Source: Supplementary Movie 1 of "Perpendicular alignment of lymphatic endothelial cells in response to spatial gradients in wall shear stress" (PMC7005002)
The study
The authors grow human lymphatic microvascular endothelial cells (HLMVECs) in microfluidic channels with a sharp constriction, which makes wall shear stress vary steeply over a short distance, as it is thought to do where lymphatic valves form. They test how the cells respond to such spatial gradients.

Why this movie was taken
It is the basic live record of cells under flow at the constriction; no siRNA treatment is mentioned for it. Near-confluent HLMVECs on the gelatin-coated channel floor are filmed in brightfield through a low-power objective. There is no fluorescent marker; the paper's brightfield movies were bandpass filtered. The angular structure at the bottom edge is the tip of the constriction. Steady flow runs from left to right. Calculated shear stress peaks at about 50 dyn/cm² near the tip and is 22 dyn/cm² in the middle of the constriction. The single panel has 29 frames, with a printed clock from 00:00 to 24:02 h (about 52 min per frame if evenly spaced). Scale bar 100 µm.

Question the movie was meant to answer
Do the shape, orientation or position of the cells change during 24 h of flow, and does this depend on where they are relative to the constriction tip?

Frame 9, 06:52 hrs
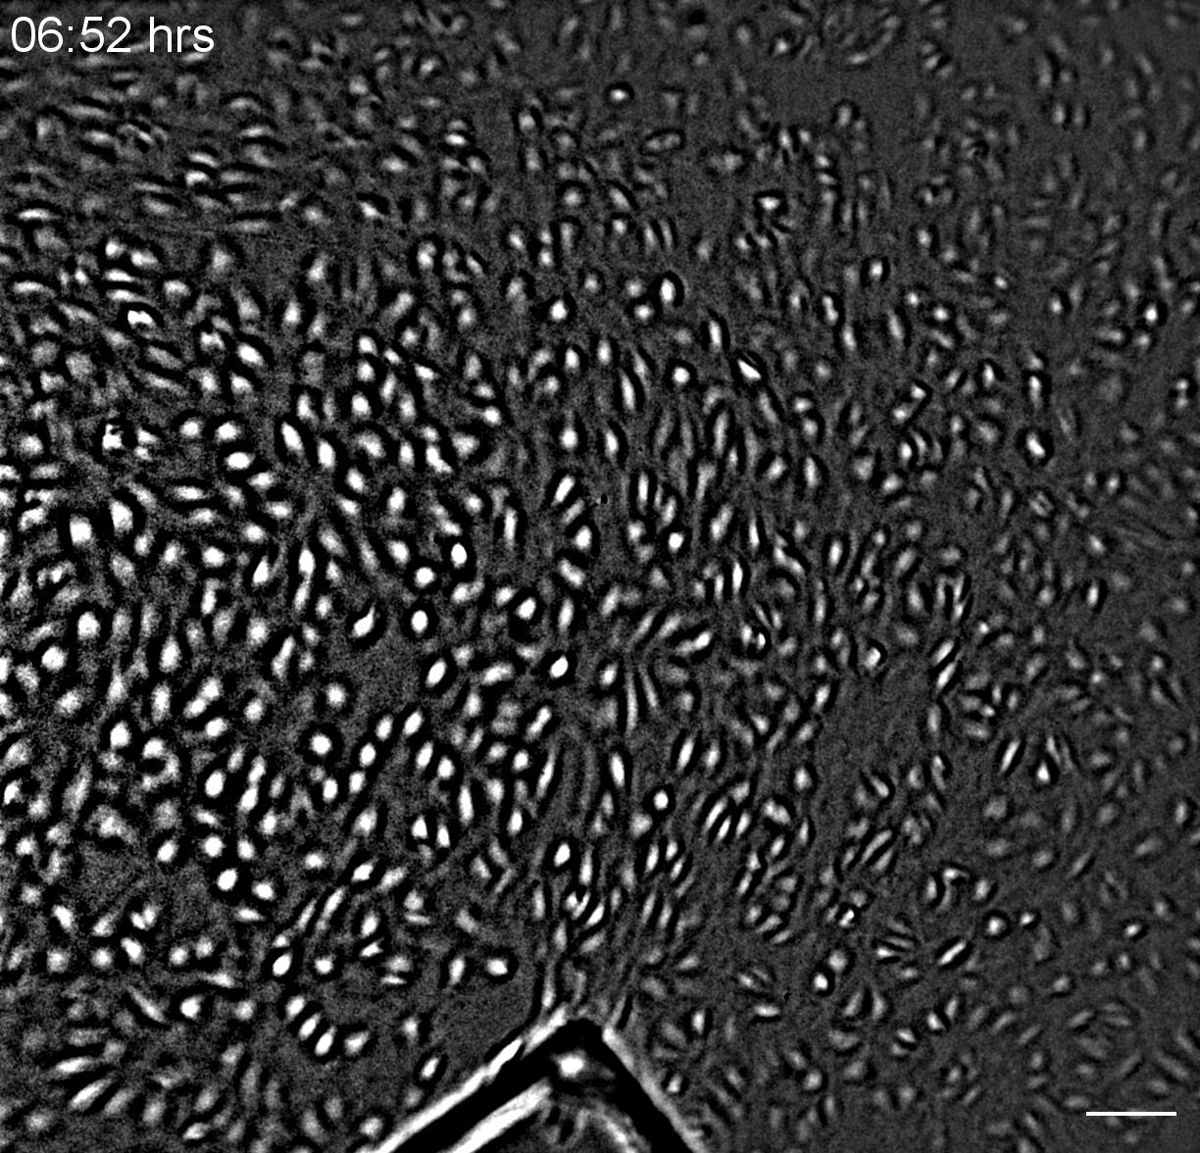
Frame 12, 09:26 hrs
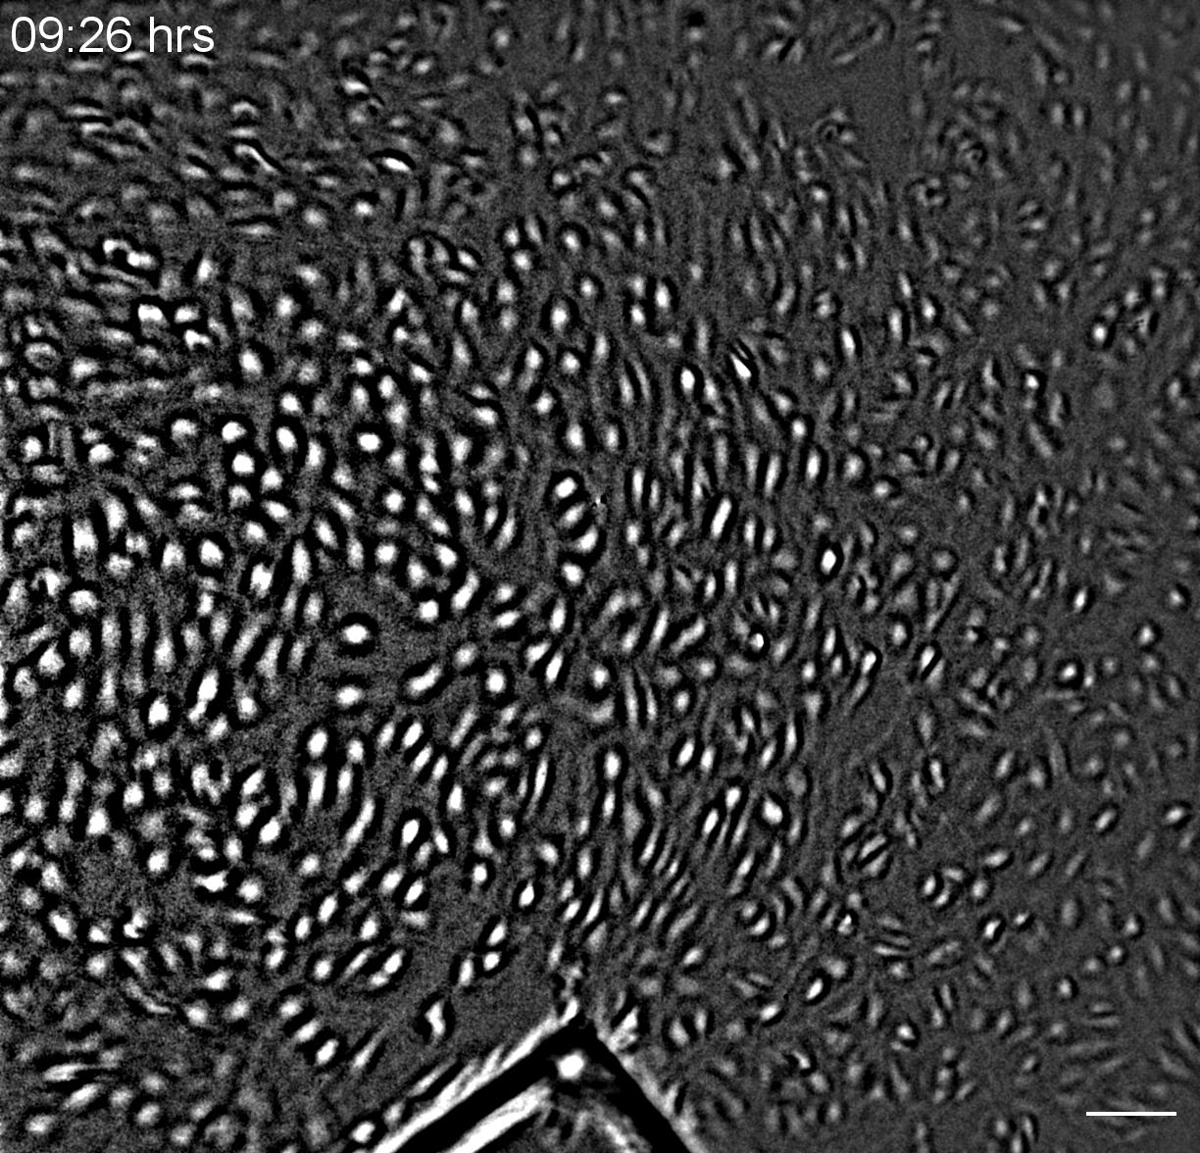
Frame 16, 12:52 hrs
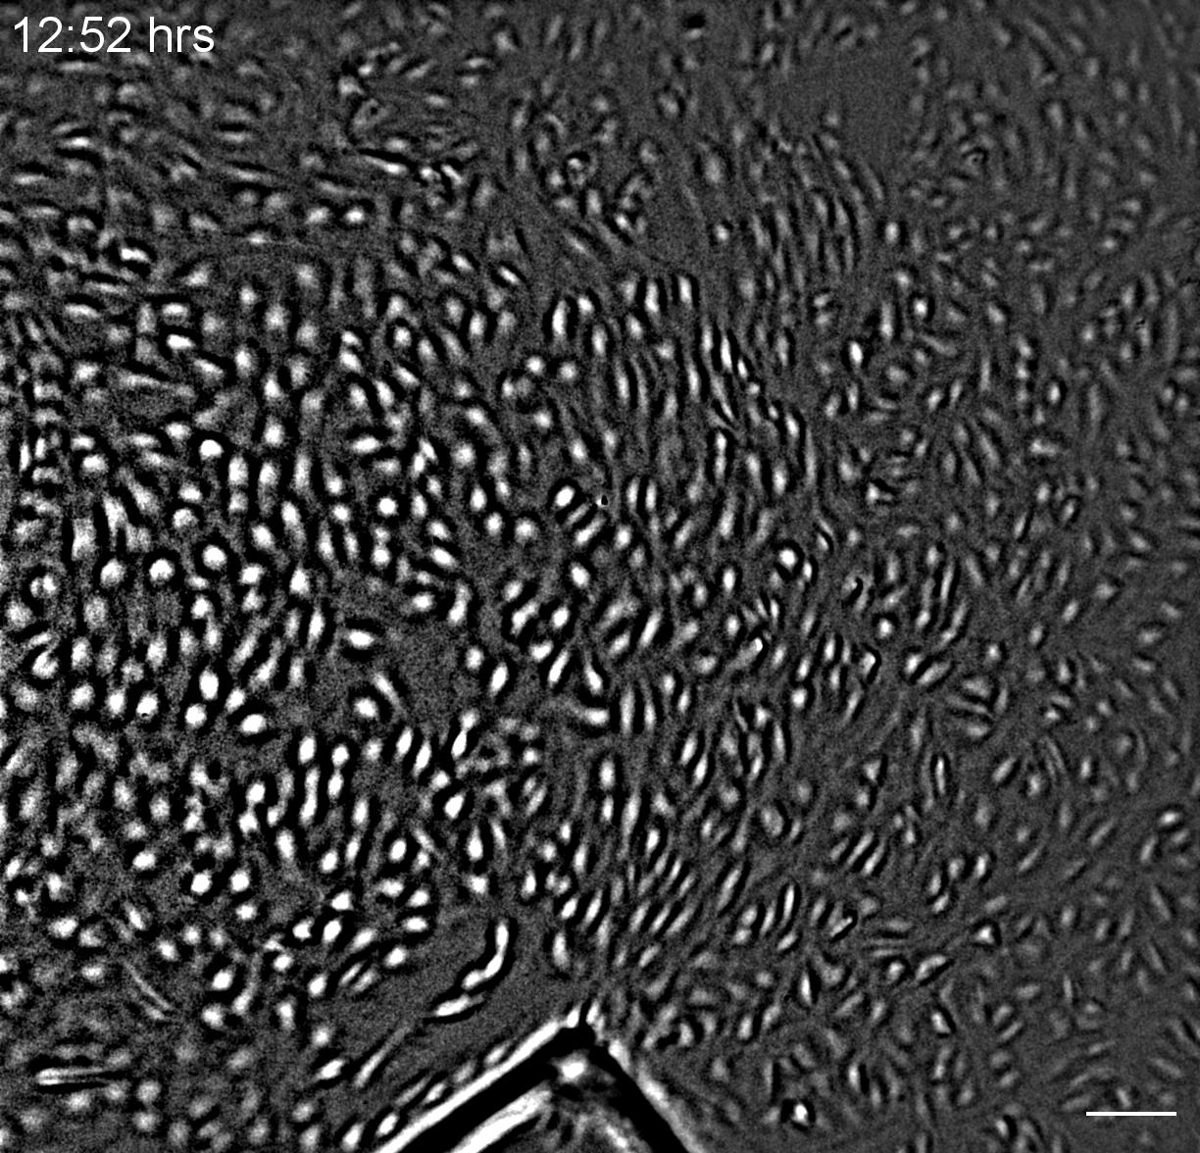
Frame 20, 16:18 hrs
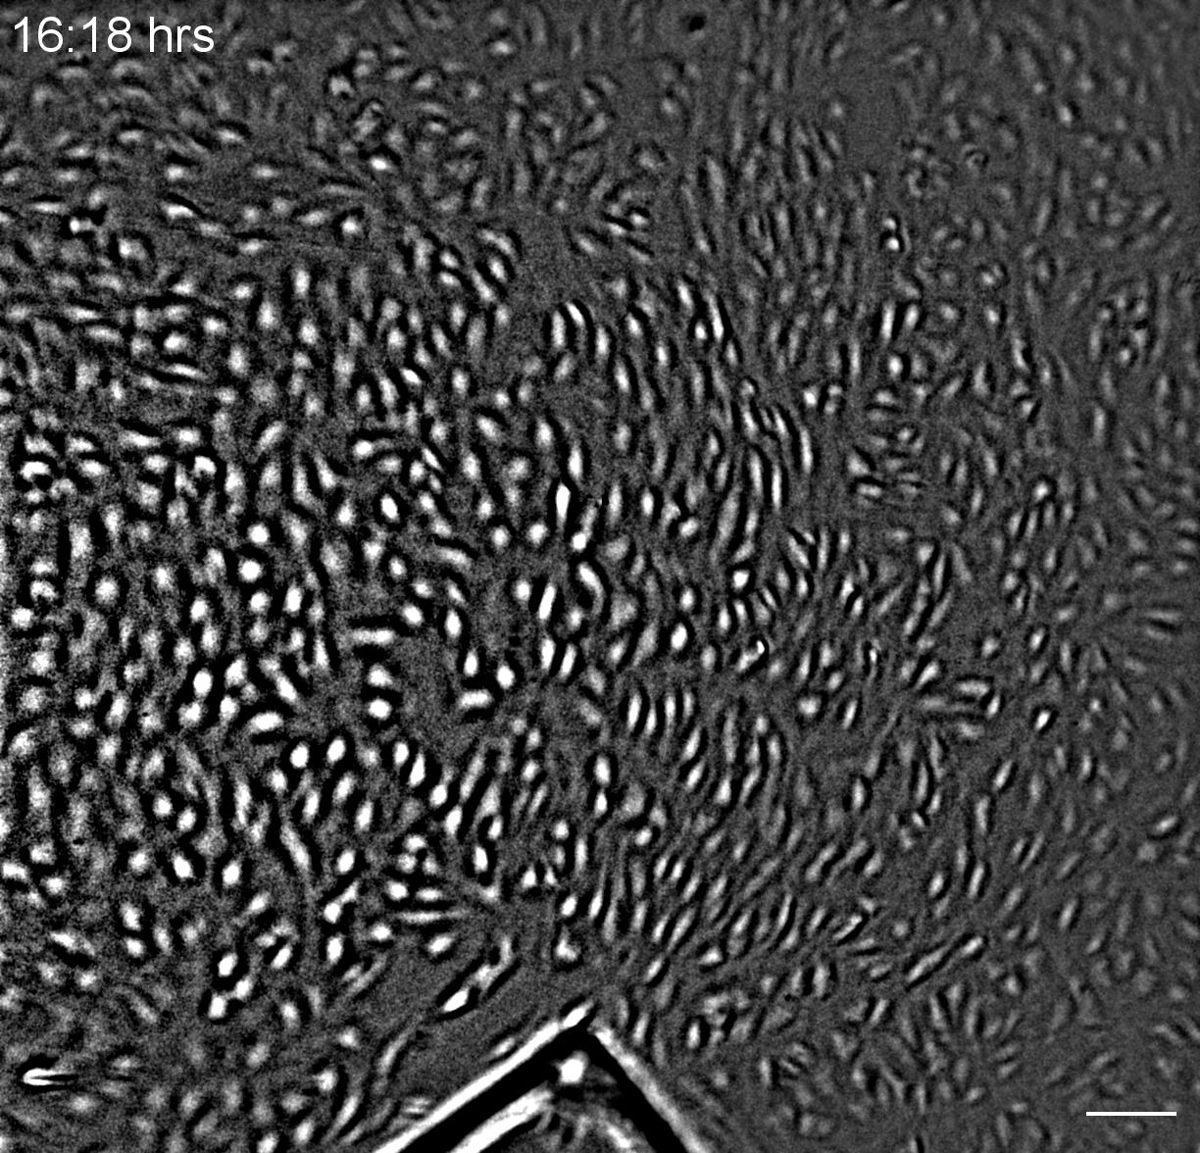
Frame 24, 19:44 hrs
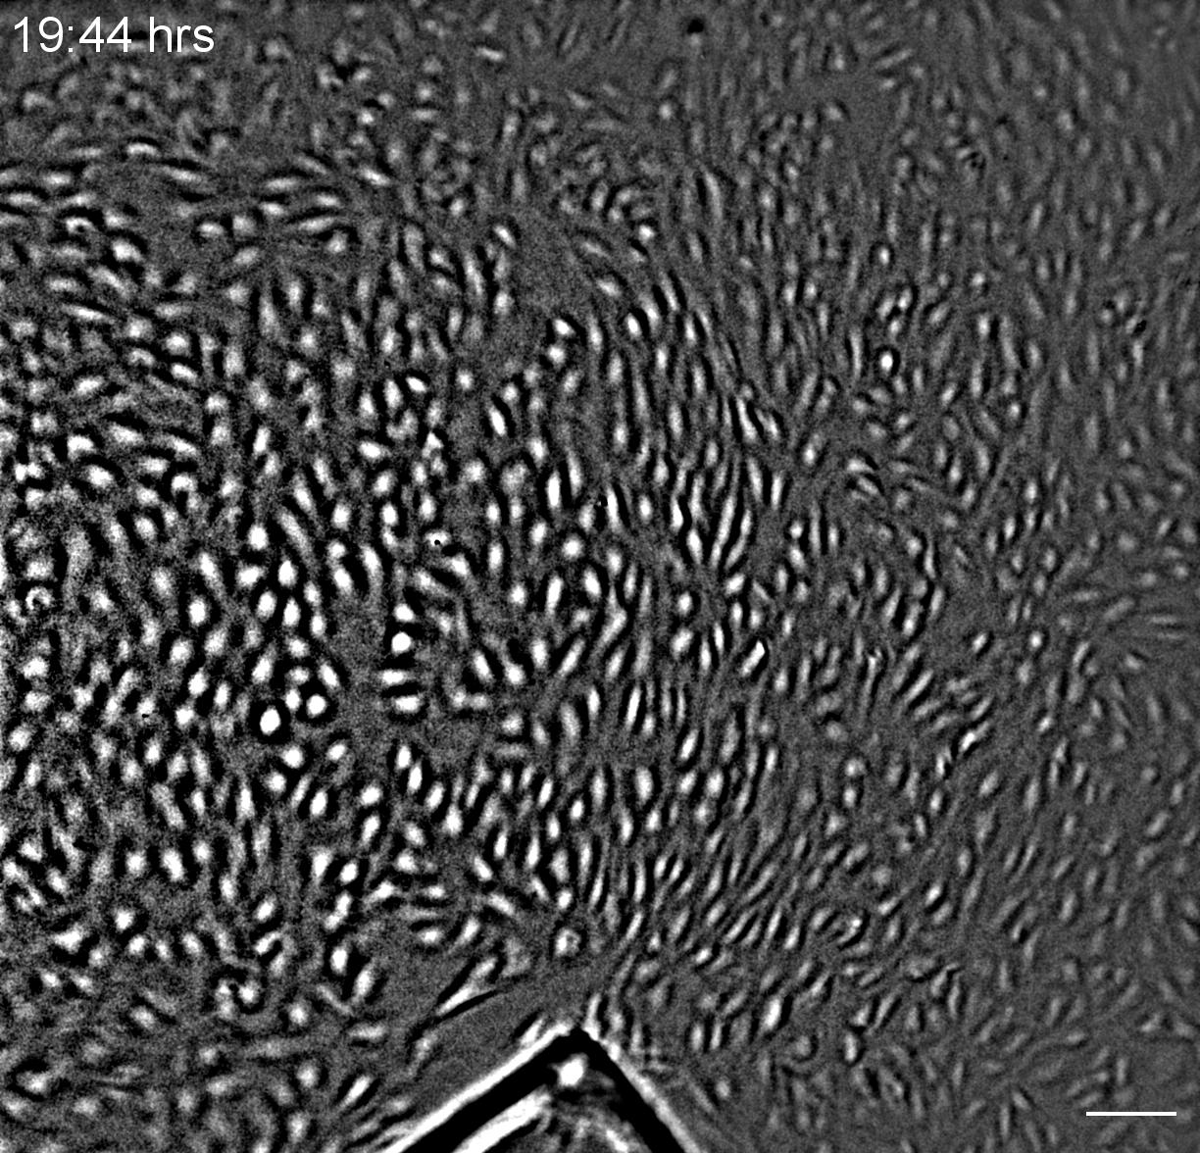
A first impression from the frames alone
The cross-flow orientation is a one-sided fan around the tip, not a mirror-symmetric pattern. Seen: slender centres become nearly upright above the tip and lean progressively downstream beyond it, as if radiating from the tip. On the upstream side, centres stay mixed, slant along the wall, or border a sparse strip. Established: low-Reynolds-number flow past a symmetric constriction would be close to symmetric in shear magnitude upstream and downstream, but cells meet rising shear on one side and falling shear on the other. Inference: cells may read the sign of the gradient along the flow, or diverging versus converging streamlines, rather than shear magnitude alone. Initial transverse patches, weaker downstream contrast and an asymmetric field of view are alternatives.

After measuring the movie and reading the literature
Cells fan out mainly downstream of a constriction
In the one available channel, lymphatic lining cells end a day of flow more orderly just downstream of a sharp narrowing than just upstream, but upstream cells had been the more orderly for the first half, and much of the apparent one-sided tilt disappears if the picture is taken to be slightly rotated.

The test that would decide this, reversing the flow, is not in the paper, and there is one movie of one tip; the cause is therefore untested.

What is seen: by 24 h the cells just downstream of the tip stand across the flow in a coherent fan. Their order is 0.83 (117 cells) against 0.44 upstream (80 cells), and they lean downstream by 37 degrees near the wall level, falling to 5 degrees higher up; at time zero neither side is ordered. A structure-tensor measure agrees, and gain, clipping and blur do not remove the downstream order.

What speaks against the first reader: upstream cells were the more ordered in all of frames 1-14, and downstream cells only in frames 17-29. Resampling neighbouring cells as blocks, the order difference is clear in one of three frames tested, the last (+0.32 [0.12, 0.54]), and absent 350-600 pixels above the tip. The notch faces make unequal angles with the image; its bisector is near 80 degrees. About that axis, upstream and downstream cells lean by +5 and -16 degrees, and the overall departure from mirror symmetry includes zero (-11 [-24, 5]). It persists by the wall, where upstream cells slant along it, and reverses sign far from the tip. Image rotation and an asymmetric mould are both possible; either spoils a simple left-right comparison.

The interpretation's premise also fails. Flow rate and channel size imply a Reynolds number of about 45-50 on channel height (my calculation), and the published map has its hot spot at and upstream of the tip and a slow wake downstream. Shear is not matched at mirrored positions, so a side difference cannot isolate the gradient's sign. In a rough flow model, downstream cells follow the perpendicular of curved streamlines slightly better than that of the channel, but upstream cells follow it worse, and a radial pattern does as well downstream under one notch geometry. Patch history, wall guidance and the wake remain live.

The paper plots Left and Right separately; Right is the more perpendicular at 24 h but was already biased at 0 h, and the text's 'no change' and 'parallel' hardly describe the plots. Its order parameter discards the sign of the lean. The one small downstream actin field leans the other way. Perpendicular alignment itself is known. What is left is a late difference in order in one channel: worth a flow-reversal test, not evidence of gradient-sign sensing.

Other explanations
1. Cells read the SIGN of the shear gradient (reader's hypothesis), about 12%. For: DN order exceeds UP at frame 29. Against: UP exceeded DN in all of frames 1-14. Sign is confounded with wake, shear magnitude, wall slant, streamline curvature and side. Alignment with the modelled shear-gradient direction is moderate DN (0.52-0.55) and absent UP (-0.05 to -0.12).
2. Alignment to the notch or radially to the tip regardless of flow, about 12%. For: radial fit DN 0.60-0.71. Against: UP only 0.13-0.33; the published no-flow Tip control stays scattered, median near -0.3 at 24 h. No-flow Left/Right is not shown.
3. Local history: initial patches, sparse upstream strip, density, collective spread, about 18%. For: UP order declines after frame 12 (untested) and a sparse strip lies by the upstream wall; published Right was perpendicular-biased at 0 h, median about -0.5. Against: the DN box here starts disordered (S 0.14).
4. Contrast or blob-shape artefact of the brighter upstream side, about 2%: gain/blur control unchanged.
5. Asymmetric mould rather than image rotation (modifies the leading account): not excluded. Fig. 1b draws a similarly unequal notch; the Fig. 1a schematic looks roughly symmetric.

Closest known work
Nearest opened: PMC7005002, same movie; perpendicular alignment at the tip and Left/Right OOP are known. Left as new: only the signed lean, the late overtaking of upstream by downstream order, and the notch-axis correction, in one channel.
PMC13731646 (opened, passages): impinging flow; cites that lymphatic microvascular cells lie parallel at low shear and perpendicular above a threshold and migrate against flow; its own result is upstream migration and traction in gradients; no converging/diverging mirror test seen.
PMC9165505 (opened, passages): endothelium flips to perpendicular with flow intensity alone (8 Pa); no constriction found in the passages.
PMC5769631 (abstract only): endocardial convergence and anisotropic shear patterns in zebrafish; different readout.
PMC11869837, PMC4874920, PMC6589782 (from titles: combined spatial/temporal flow, tunable gradients, calcium pulses in gradients): tried, not in the open collection; content unchecked and could contain this.
From memory only: arterial-endothelium studies of positive versus negative shear gradients found sign-dependent alignment; my searches did not return them.

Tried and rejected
Contrast, saturation or blur as cause of the side difference. Drift and repeated frames: small drift, none repeated. Pure radial pattern: fails upstream, overstates the downstream turn. Pure perpendicular-to-streamline: leaves 14-17 deg downstream and does worse than a fixed axis upstream. Per-cell permutation p-values are overstated because neighbours are correlated; block bootstrap used instead. First flow simulation crashed; the second is not fully converged. Supplementary Fig. 8 as a replicate: one small field, unknown position, leans the wrong way.

